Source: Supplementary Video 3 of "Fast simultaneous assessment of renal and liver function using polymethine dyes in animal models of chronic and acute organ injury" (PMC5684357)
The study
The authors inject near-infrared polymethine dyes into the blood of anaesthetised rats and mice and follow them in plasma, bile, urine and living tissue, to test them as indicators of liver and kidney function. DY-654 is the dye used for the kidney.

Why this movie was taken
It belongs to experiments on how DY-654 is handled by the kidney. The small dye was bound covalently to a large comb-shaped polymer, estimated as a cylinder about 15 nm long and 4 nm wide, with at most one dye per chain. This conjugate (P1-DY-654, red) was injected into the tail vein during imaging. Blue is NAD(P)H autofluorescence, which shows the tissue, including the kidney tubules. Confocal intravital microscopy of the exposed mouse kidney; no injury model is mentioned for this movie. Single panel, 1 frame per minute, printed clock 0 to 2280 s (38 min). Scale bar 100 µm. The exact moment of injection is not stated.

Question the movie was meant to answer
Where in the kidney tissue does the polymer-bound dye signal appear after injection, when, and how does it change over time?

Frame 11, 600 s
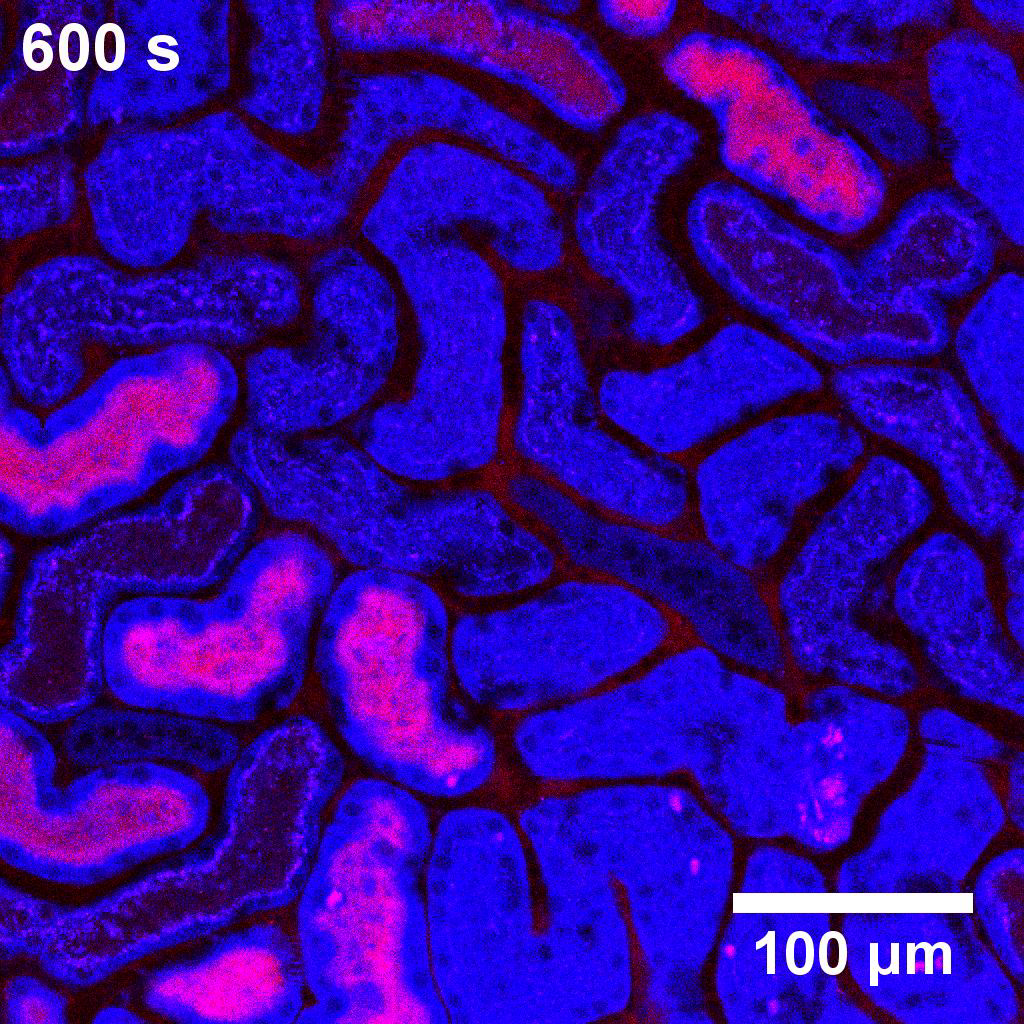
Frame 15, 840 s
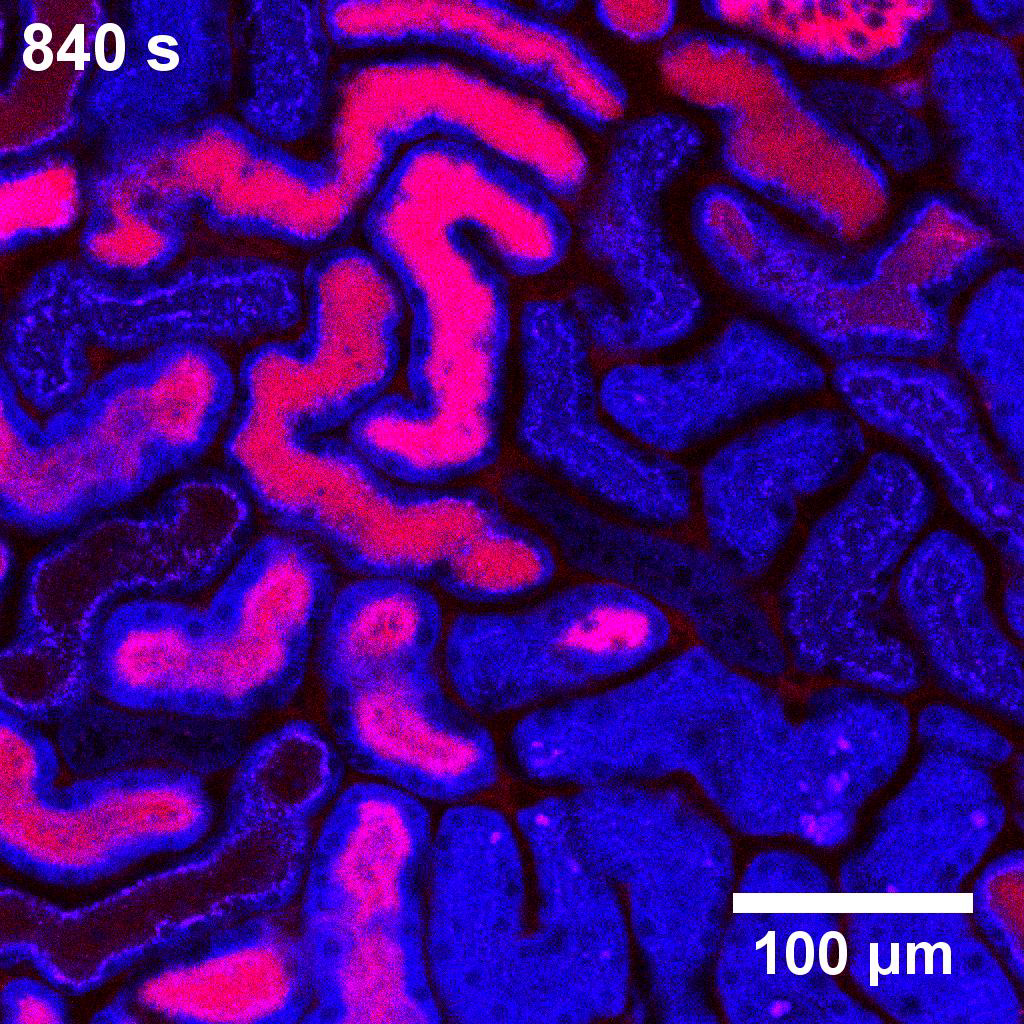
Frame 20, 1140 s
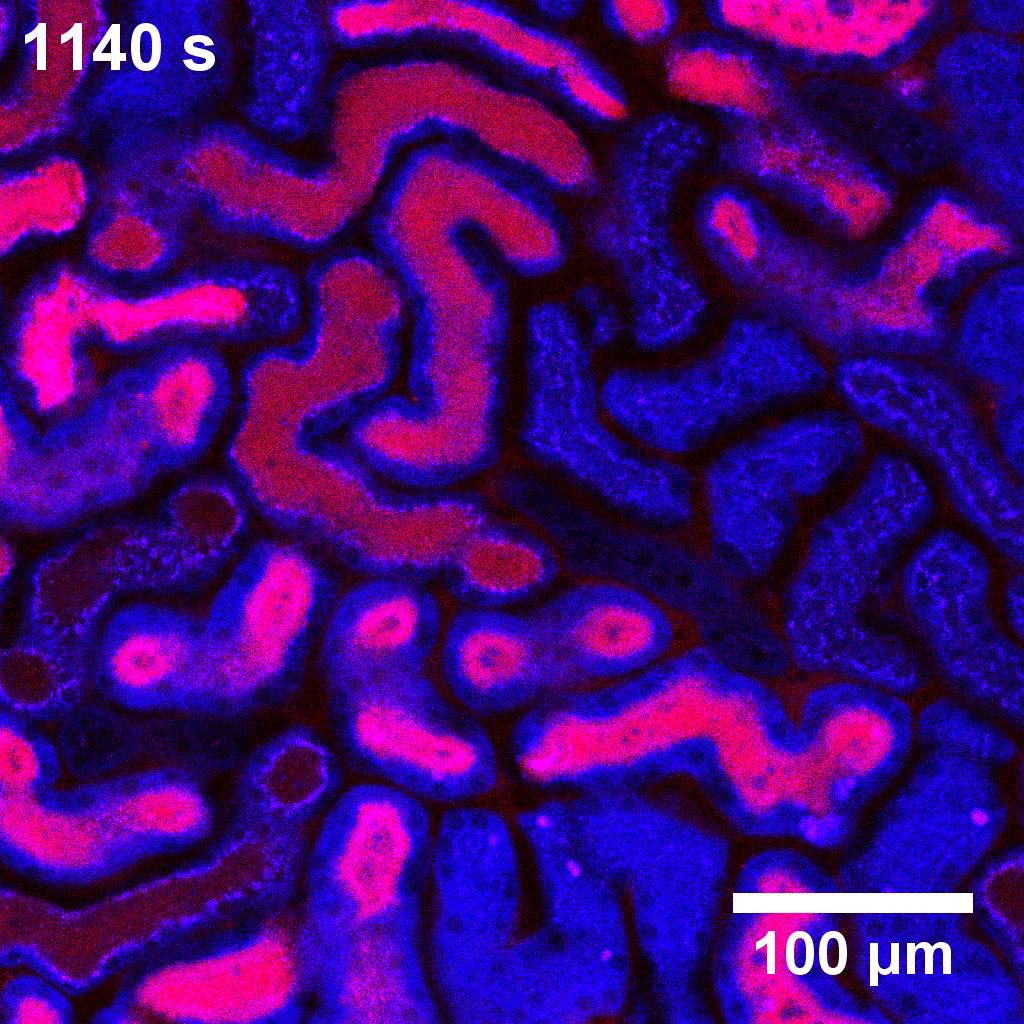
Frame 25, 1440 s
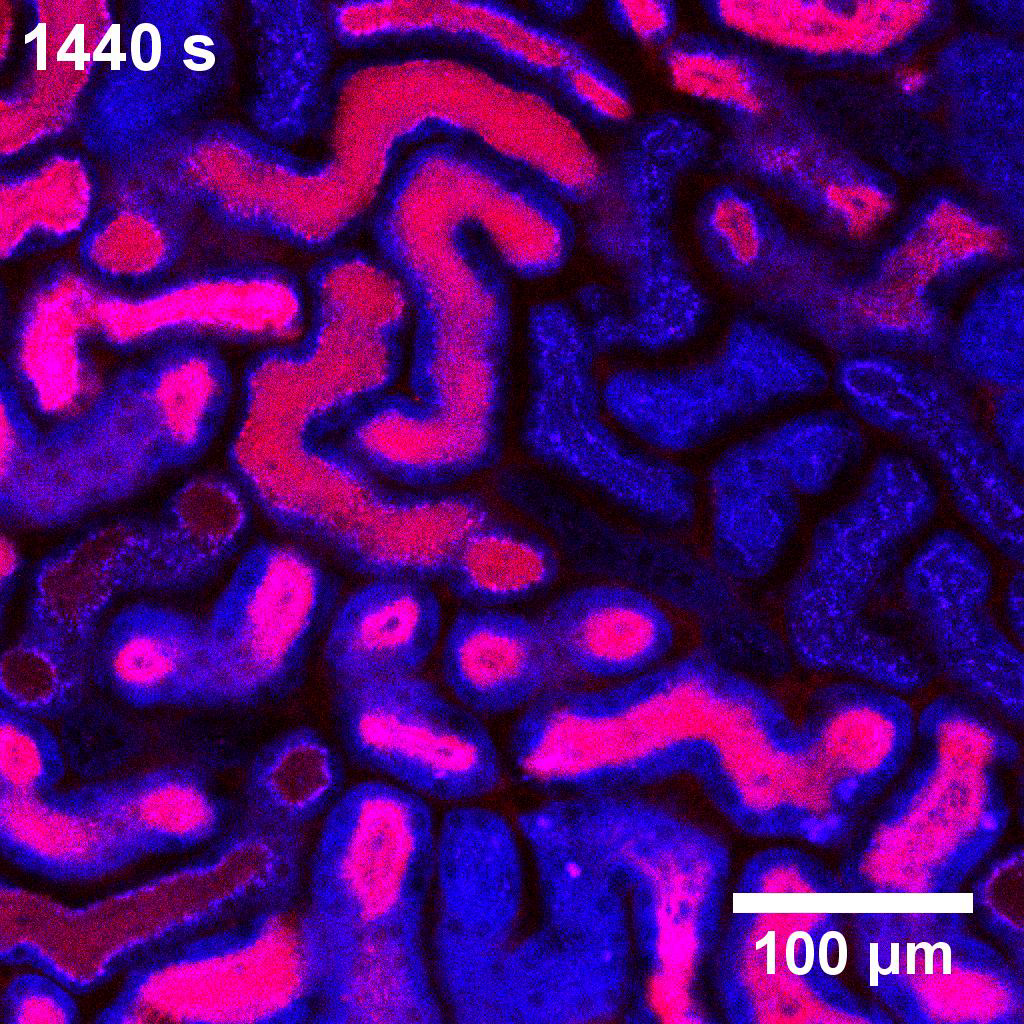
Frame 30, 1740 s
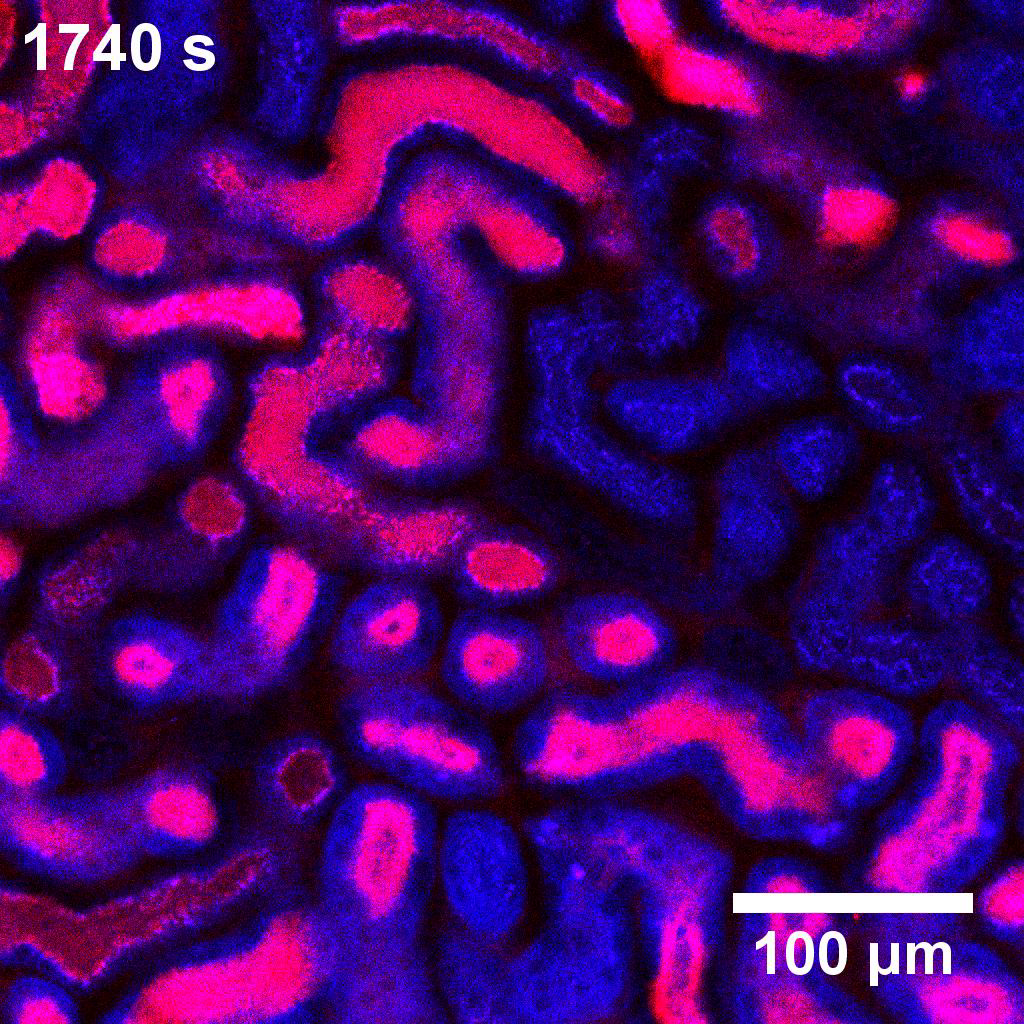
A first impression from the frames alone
The front is too sharp for a freely diffusing conjugate moving this slowly. Seen: P1-DY-654 enters one end at 1020 s, ends abruptly in mid-lumen at 1080 and 1140 s (edge about 10 µm or less), reaches the visible end by 1200 s and then stays bright. It advances about 40-55 µm per minute. Estimate: a rod 15 nm by 4 nm in water at body temperature should diffuse at several tens of µm²/s, so in 60 s it would spread by tens of µm up to about 100 µm. Slow plug flow or near-stagnant fluid should therefore give a blurred edge. Inference: label may be captured as it arrives, like a chromatographic front that advances as each stretch of brush border or apical endocytic apparatus fills. Bulk fluid could then move much faster than the front, and the notes' conclusion of nearly stagnant filtrate would be wrong. Alternatives are viscous or gel-like contents, aggregated conjugate, or fluid peeling open a closed lumen, although apical lines already appear separated ahead of the front.

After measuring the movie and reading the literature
Sharp slow dye front in one kidney tubule
In one mouse kidney tubule, polymer-bound dye advanced about 40-50 µm a minute behind an edge only 4-12 µm wide, too sharp for slow movement through still, open, watery fluid, but this movie cannot show whether the cause is dye capture, a nearly closed tubule, thick contents or jerky flow.

What is missing comes first. The cause of the front cannot be tested with these files: there is no inert second tracer, no bleaching, no unclipped red and no imaging faster than one frame per minute. The one test of an opening lumen that could be run came out mostly against it.

What is seen is solid for one tubule. P1-DY-654 enters by frame 18 and moves 52, then 42 µm per minute to the visible end by frame 21. The edge is 10-12 µm wide in frames 18-19 and 4-6 µm in frame 20, with background more than about 20 µm ahead. Frame 18 may be a scan-line cut; frames 19 and 20 are not. Red is clipped, yet a freely diffusing rod in still water should give an edge near 250 µm after a minute, or 70 µm as displayed at 100 times the clip. Four other tubules have edges of 7-13 µm, each in a single frame. Slow movement through still, open, watery fluid is therefore a poor description of this tubule. That part of the first reader's argument holds.

The second part, capture by the wall, is untested. Label does stay in the tubule to the end, which fits. In the one free-dye tubule measured, the core emptied within about 20 s and left a rim, so free dye there was mostly loose, but this need not hold for the polymer.

I give slightly more weight to dye entering a narrow lumen filled by brush border, at about 38%. In the free-dye tubule, apical lines 10 µm apart enclosed a blue, not clear, space until the gap later widened. This shows that separated lines do not prove an open lumen. Against it, that gap did not widen when dye entered, only some 90 s later. In the L tubule one of three slabs did not change and two widened by 1-2 µm, and its core had already darkened before dye came. The free-dye case is one tubule and one interior frame, and may be a fresh arrival. Viscous polymer and stop-and-go flow also remain open.

The AKI movie showed no such front where inspected. The paper text, Figs 4 and 5 and supplement captions do not mention the front; the images of Fig. S3, which show this experiment, could not be seen. The nearest opened papers follow luminal dye to measure filtration or protein uptake along the tubule. What is new is small: one measured sharp, slow polymer front of unknown cause.

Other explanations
A. Label capture, a retarded chromatographic front: about 25%. Untested. For: blank lumen ahead; L label persists to the end of the movie; a thin apical rim remains in the free-dye tubule after washout. Against: in 1 of 1 free-dye tubule the lumen core emptied within about 20 s (red about 250 to 8), which says little about the polymer; at three of four points in two long P1 tubules red fell from 211-252 to 138-156 by frame 18, and later partly rose at some of them, so their contents change. Estimate: fluid of roughly 10-100 µm/s is needed for so sharp an edge by wall uptake, assuming an open 5 µm-radius lumen.
B. Stop-and-go flow caught just after each jump: about 15%. For: most fills occur within one frame. Against: edges would have to be under 0.15 s old in both frames 19 and 20. It cannot be excluded for the four single-frame P1 edges or the free-dye frame.
C. Viscous or phase-separated polymer: about 14%. Related oligo(2-ethyl-2-oxazoline) graft polymers with a PMMA backbone cloud near body temperature; P1's own cloud point was not found. Only 1 mol% of P1 carries dye, so lumens may hold much polymer. Untested.
D. Imaging artefact (clipping, raster, out-of-plane lumen): about 8%. Clipping cannot give 4-12 µm; raster could affect frame 18 only; depth geometry was not tested.

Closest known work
Nearest opened: PMC8210690 (passages): follows Lucifer yellow along mouse proximal tubules to compute single-nephron filtration. Same: moving luminal signal. Different: freely filtered, non-resorbed dye; no slow sharp front in the passages read. PMC9522658 (passages): filtered proteins taken up along S1, with uptake length increased in Ocrl mutants. Same: axial capture idea. Different: proteins inside cells, not a luminal edge. PMC5951374 (passages): clouding of related graft polymers; no kidney. Abstract only: PMC13578819 (flow opens a collapsed vas deferens), PMC8050301 and PMC8988037 (kidney intravital imaging). What is left as new: one measured tubule in which a polymer front is too sharp for slow flow in open water; its cause is untested. Closing and reopening of tubule lumens is background knowledge, not found in a paper here.

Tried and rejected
Clipping as cause (still about 70 µm at 100 times clip). Raster cut (rejected for frames 19-20, not frame 18). Smearing or tilt (row-wise widths). Blue as unclipped dye proxy (not proportional). A front that opens the lumen as it passes: not supported by the free-dye timing and only weakly by the L tubule. Apical-line tracking failed in early frames and in the distal slab. In the free-dye tubule, frames 77-80 have 19-22 µm edges close to where the lumen leaves the plane, so only frame 76 counts as an interior edge, and it could be a fresh arrival between 10 s frames.

